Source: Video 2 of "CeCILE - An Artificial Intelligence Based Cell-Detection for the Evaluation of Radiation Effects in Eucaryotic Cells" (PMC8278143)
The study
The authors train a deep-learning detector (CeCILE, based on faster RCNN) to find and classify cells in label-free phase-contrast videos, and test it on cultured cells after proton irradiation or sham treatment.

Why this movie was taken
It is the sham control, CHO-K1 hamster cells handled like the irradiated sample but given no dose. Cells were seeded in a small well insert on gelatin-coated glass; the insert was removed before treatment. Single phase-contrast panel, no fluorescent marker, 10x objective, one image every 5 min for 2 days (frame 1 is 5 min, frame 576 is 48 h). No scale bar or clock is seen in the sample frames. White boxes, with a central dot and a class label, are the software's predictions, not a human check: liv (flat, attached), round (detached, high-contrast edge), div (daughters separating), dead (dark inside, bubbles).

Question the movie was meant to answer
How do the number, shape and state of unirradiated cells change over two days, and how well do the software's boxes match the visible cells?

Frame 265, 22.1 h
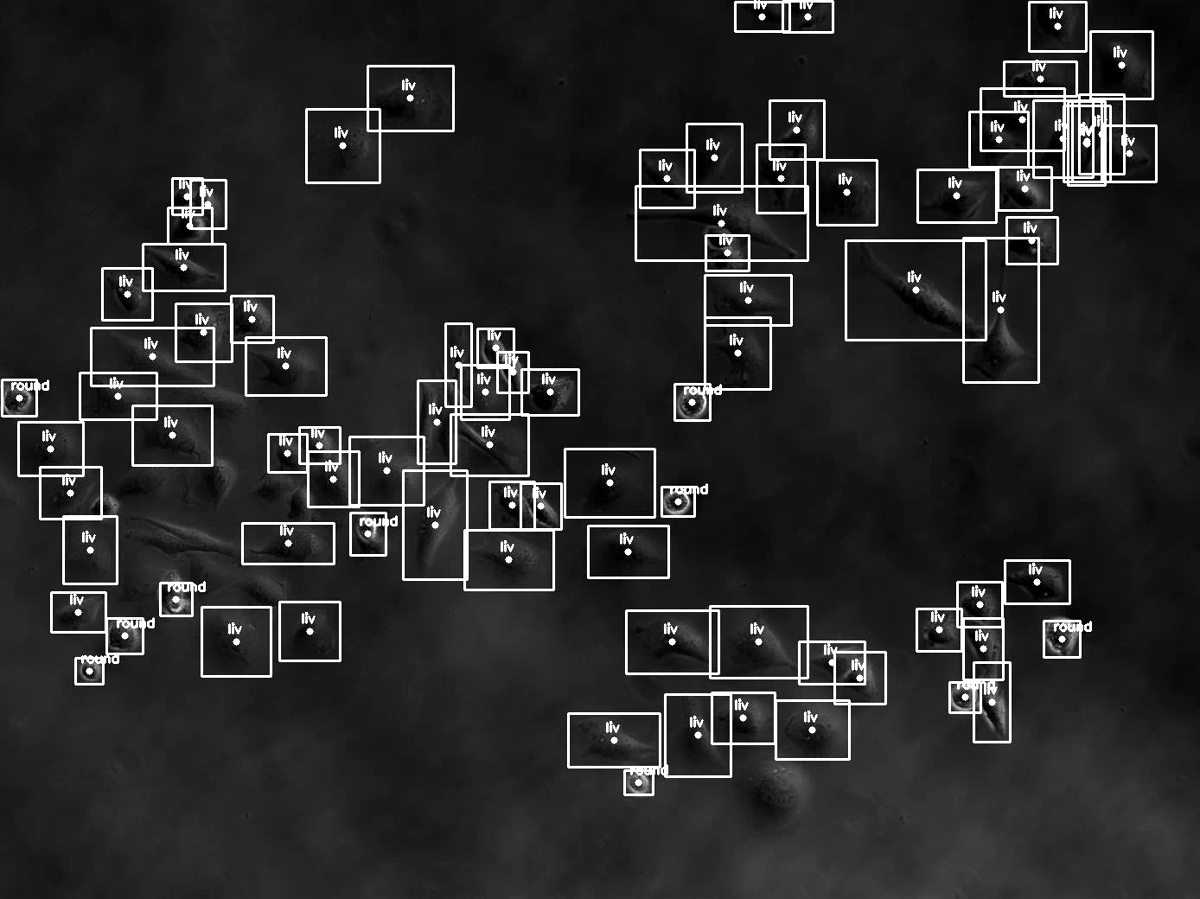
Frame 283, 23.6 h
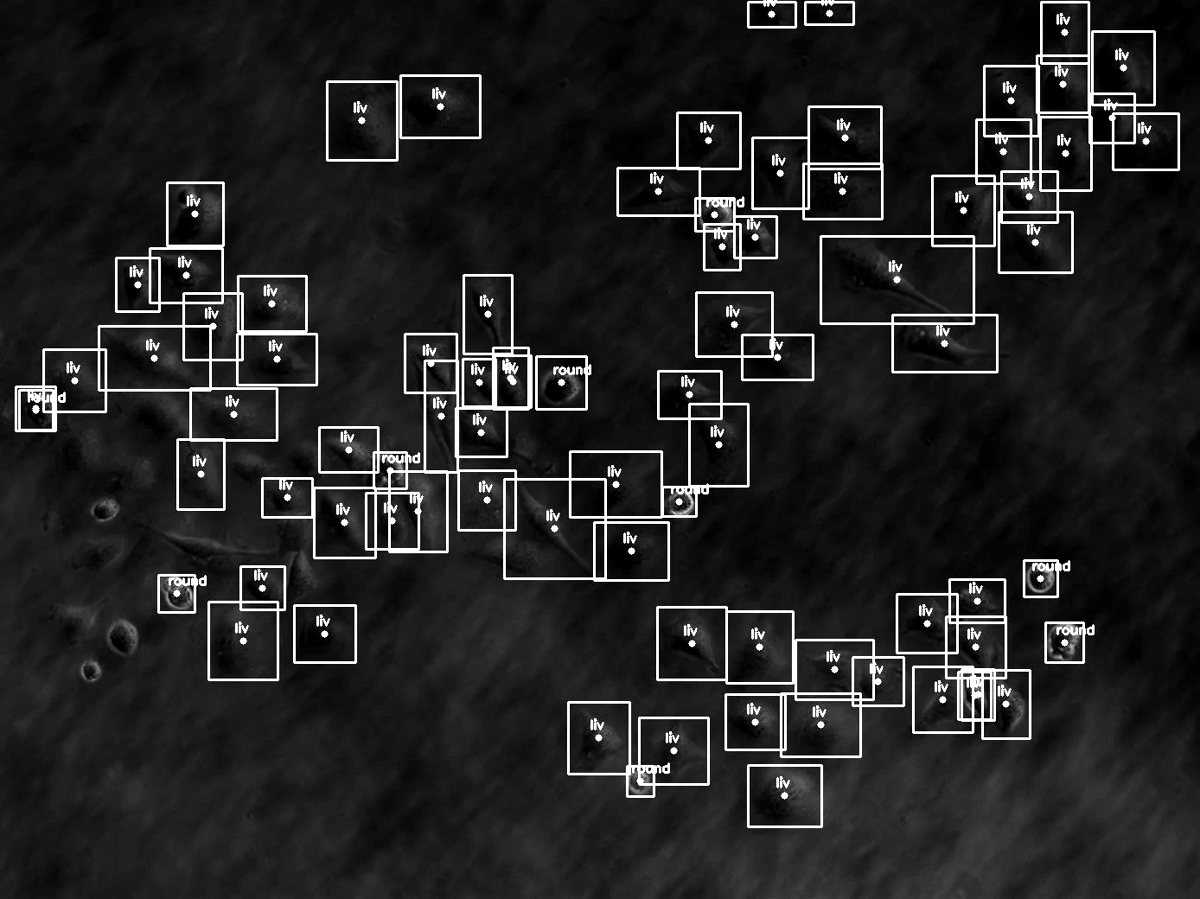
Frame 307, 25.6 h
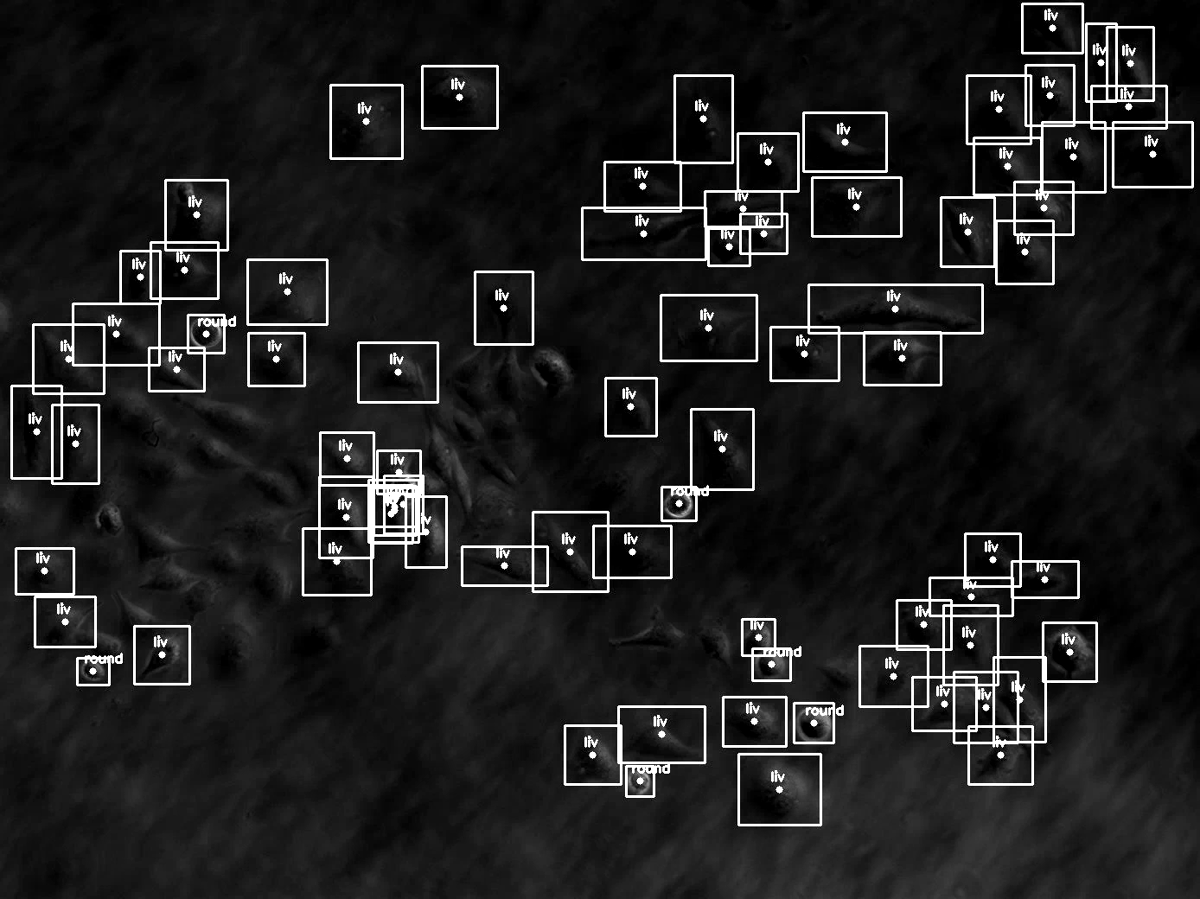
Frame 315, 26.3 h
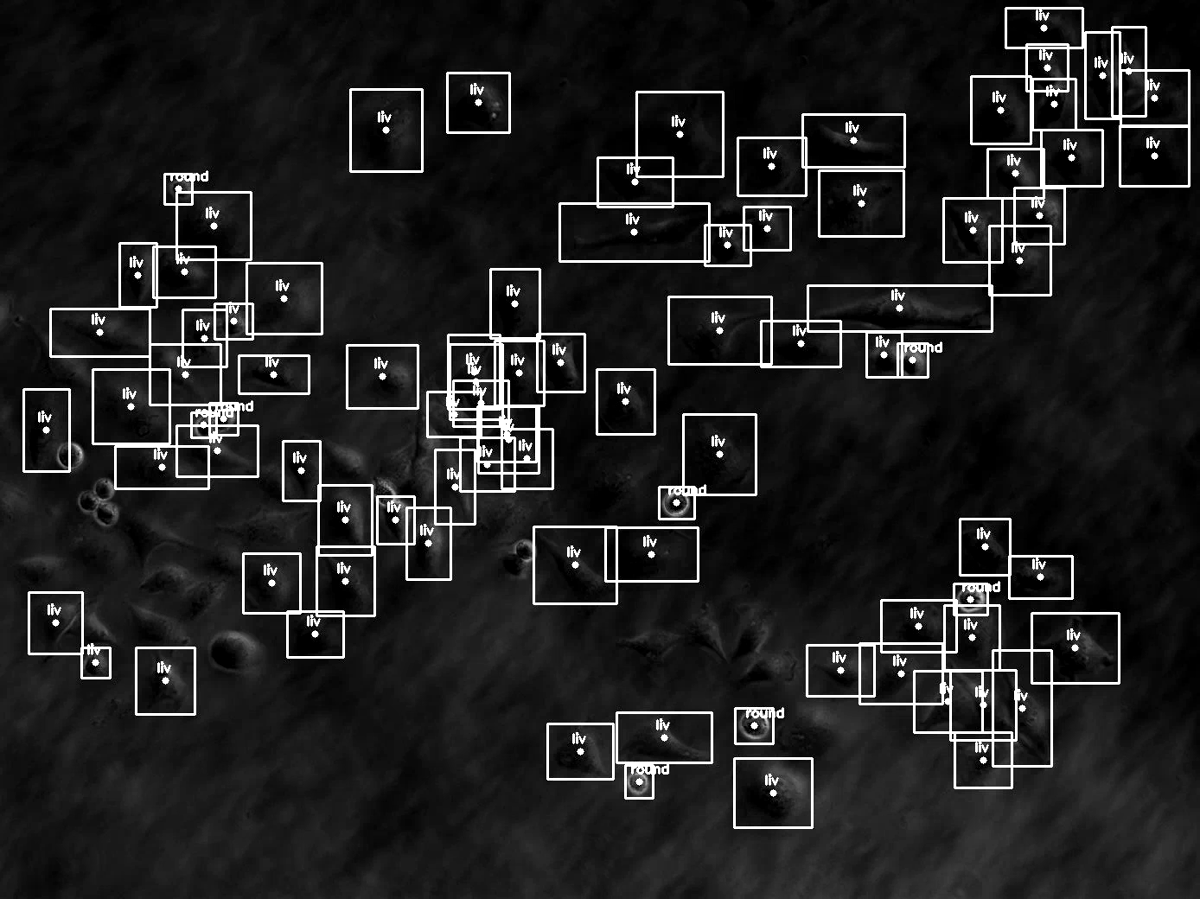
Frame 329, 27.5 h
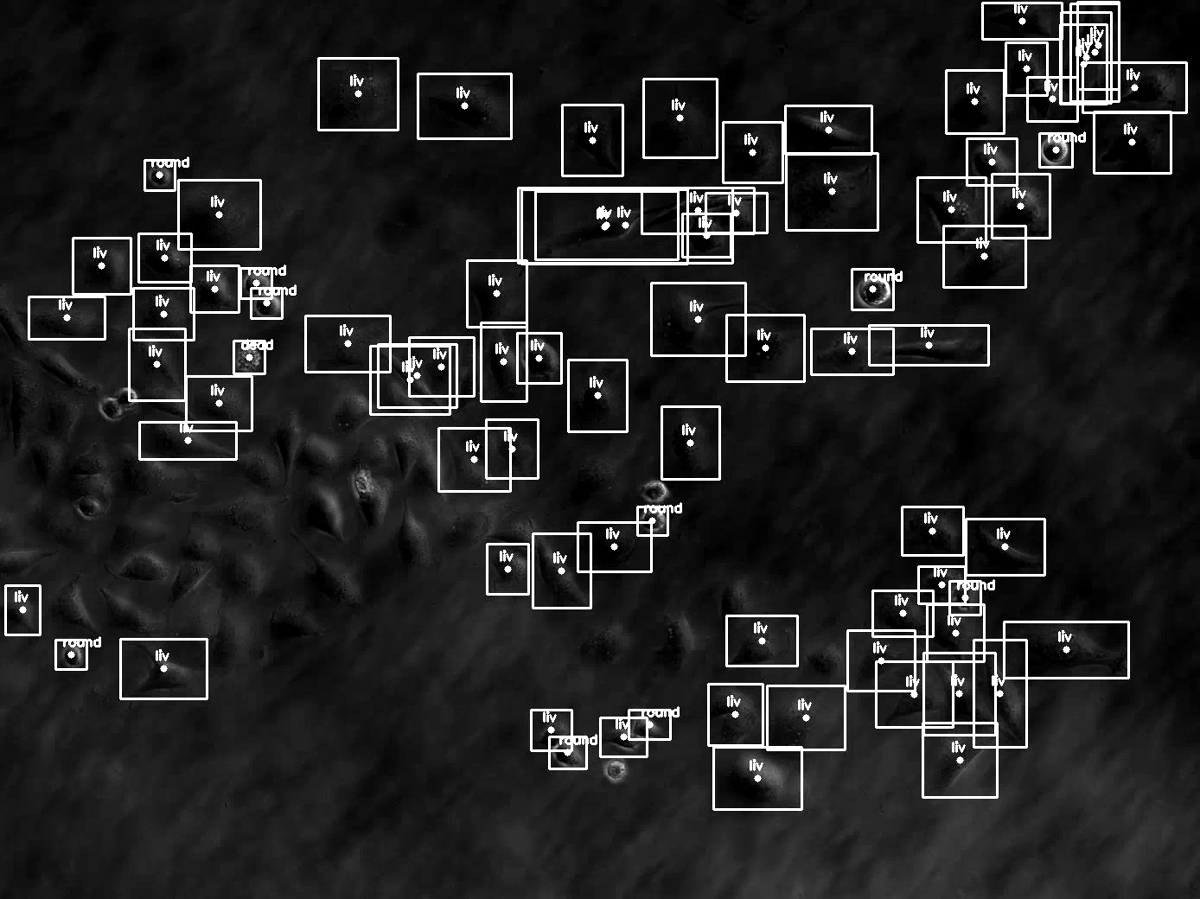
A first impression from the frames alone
A long-interphase cell splits three ways, two products apparently re-merge, and the broad product shows no further division in about 16 h. Seen: the mother is flat and isolated from the start to about 20.2 h, a clean ball at 20.4-21.0 h, two bodies at 21.1 h and three by 21.4-22.1 h. By 23.3 h there is one broad flat cell plus a small round body. In the sampled frames to 39.7 h a broad flat cell stays there with no obvious pair. Known: tripolar mitosis followed by furrow regression can give multinucleate cells, and CHO-K1 is generally described as lacking normal p53 function, so a p53-dependent tetraploid arrest would not be the simple expectation. Inference: the mother may already have been polyploid, since it had not divided for over 20 h while another lineage cycles in about 11.7 h. The merged product may then be arrested or slow.

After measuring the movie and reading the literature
Untreated cell splits three ways; two parts rejoin
In one untreated hamster cell, an unusually large rounded cell split into three; after about two hours two of the parts became one broad flat cell with no further division seen for about 25 hours, while the third shrank to a small dead-looking body.

What cannot be tested comes first: the movie has no nuclear, spindle or membrane marker, so ploidy, pole number and true fusion are inferred. The whole sequence is seen in one cell.

That sequence is real. The topmost cell of the upper-left cluster is flat and alone for 20 h. It rounds at about frame 244, is a ball to 252, shows two bodies at 253 and three by 256-257. The third arises from the left-hand product. Between 274 and 277 the right and lower bodies become one broad cell, about two hours after they separated, and nothing leaves the empty surroundings. The upper-left body shrinks, is labelled dead at 274, and persists as a small compact remnant.

I followed the broad cell at every second or third frame to 48 h and saw no rounding. The mother's ball stage lasted about eight frames and a neighbour's division is plain in the same strips, so a similar mitosis should have been seen. The quiet period is about 25 h, or about 19 h if the crowded part after frame 504 is set aside. The paper gives 12-16 h as the cycle.

A polyploid mother is plausible, but not because of her late division: the paper describes 5 h of handling arrest and only 1.5-fold growth by 20 h. Her ball radius is about 15 px against a median of 12.5 in 27 hand-picked balls. The outcome count weakens this: of six readable large-ball divisions here, three gave three or more lobes and three gave two; in the irradiated movie three of three gave two. Size therefore does not predict the split, and I lowered that probability to 55%.

I favour tripolar division with rejoining of two products and loss of the third (about 78%). Tight overlap, or a bipolar division with a large fragment, remain possible. Arrest and slow cycling cannot be told apart. Rejoining in the other two multi-lobed divisions could not be settled.

The source paper does not report it. Its class scheme has no such state, and the figures that show this experiment give example boxes, scores and counts only. The core sequence is already in print: in chrysotile-treated HK2 cells two of three tripolar daughters fused during cytokinesis. A549 lineages link sibling fusion, multipolar division and mostly non-surviving progeny. What is left is one untreated CHO-K1 example with longer follow-up: a sound single case of a known kind.

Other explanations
1) Two products overlap or lie edge to edge without shared cytoplasm: one outline and no later separation argue against; no membrane marker. About 10%.
2) Bipolar division with a large bleb or fragment as third body, followed by cytokinesis failure of the pair: the third body is comparable in size at 258-266 and partly spread before shrinking; its nucleus is unseen. About 12%.
3) A neighbour taken for a product: not supported; the mother was isolated and no cell entered in every-frame view 252-271.
4) One body crawled away: not seen in a check.
5) Twenty undivided hours as a sign of polyploidy: weak. The paper reports about 5 h of handling arrest and a cell number of about 1.5-fold at 20 h, so many cells were still undivided.

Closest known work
Nearest, PMC3071733 (opened, passages): chrysotile-treated HK2 lung cancer cells with GFP-tubulin; tripolar metaphase gave three daughters, and in some two of the three fused during cytokinesis. Same core sequence. Differs: cell type, treatment, direct spindle view, 2-3 h follow-up. Left as new here: one untreated CHO-K1 example, with long follow-up of the rejoined product.
PMC9560164 (opened, passages): A549 lineages; 79.4% (control) and 93.2% (p53 RNAi) of multipolar divisions followed fusion, often of siblings; only 3.2-3.6% of multipolar progeny survived/reproduced. Same link between raised ploidy, multipolar division and poor progeny; passages read do not follow rejoined tripolar products.
PMC6721694 (opened, passages): polyploid MGC-803 and MCF-7 cells often divide multipolarly, also in unheated controls; says heat-induced multinucleate CHO cells are apt to die.
PMC13267767 (search opening only): multipolar segregation limits proliferation after genome duplication.
PMC2289843 (search opening only): chromosome segregation in multipolar mitoses.

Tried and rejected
First radius fit contaminated by boxes and labels, discarded. First ring scan gave no output, rerun lighter. Ball detection mixes mitotic balls with other round cells, so no rate of tripolar division is claimed. The idea that large balls divide in more than two parts was tested and only half held: 3 of 6 here, 0 of 3 in the other movie. Rejoining was looked for in the other two multi-lobed divisions: lobes at 235,654 give a faint broad area by 326-333 and those at 764,786 appear as two broad bodies by 353, but outlines are too faint or crowded to decide. Literature searches found no match specific to CHO cells.

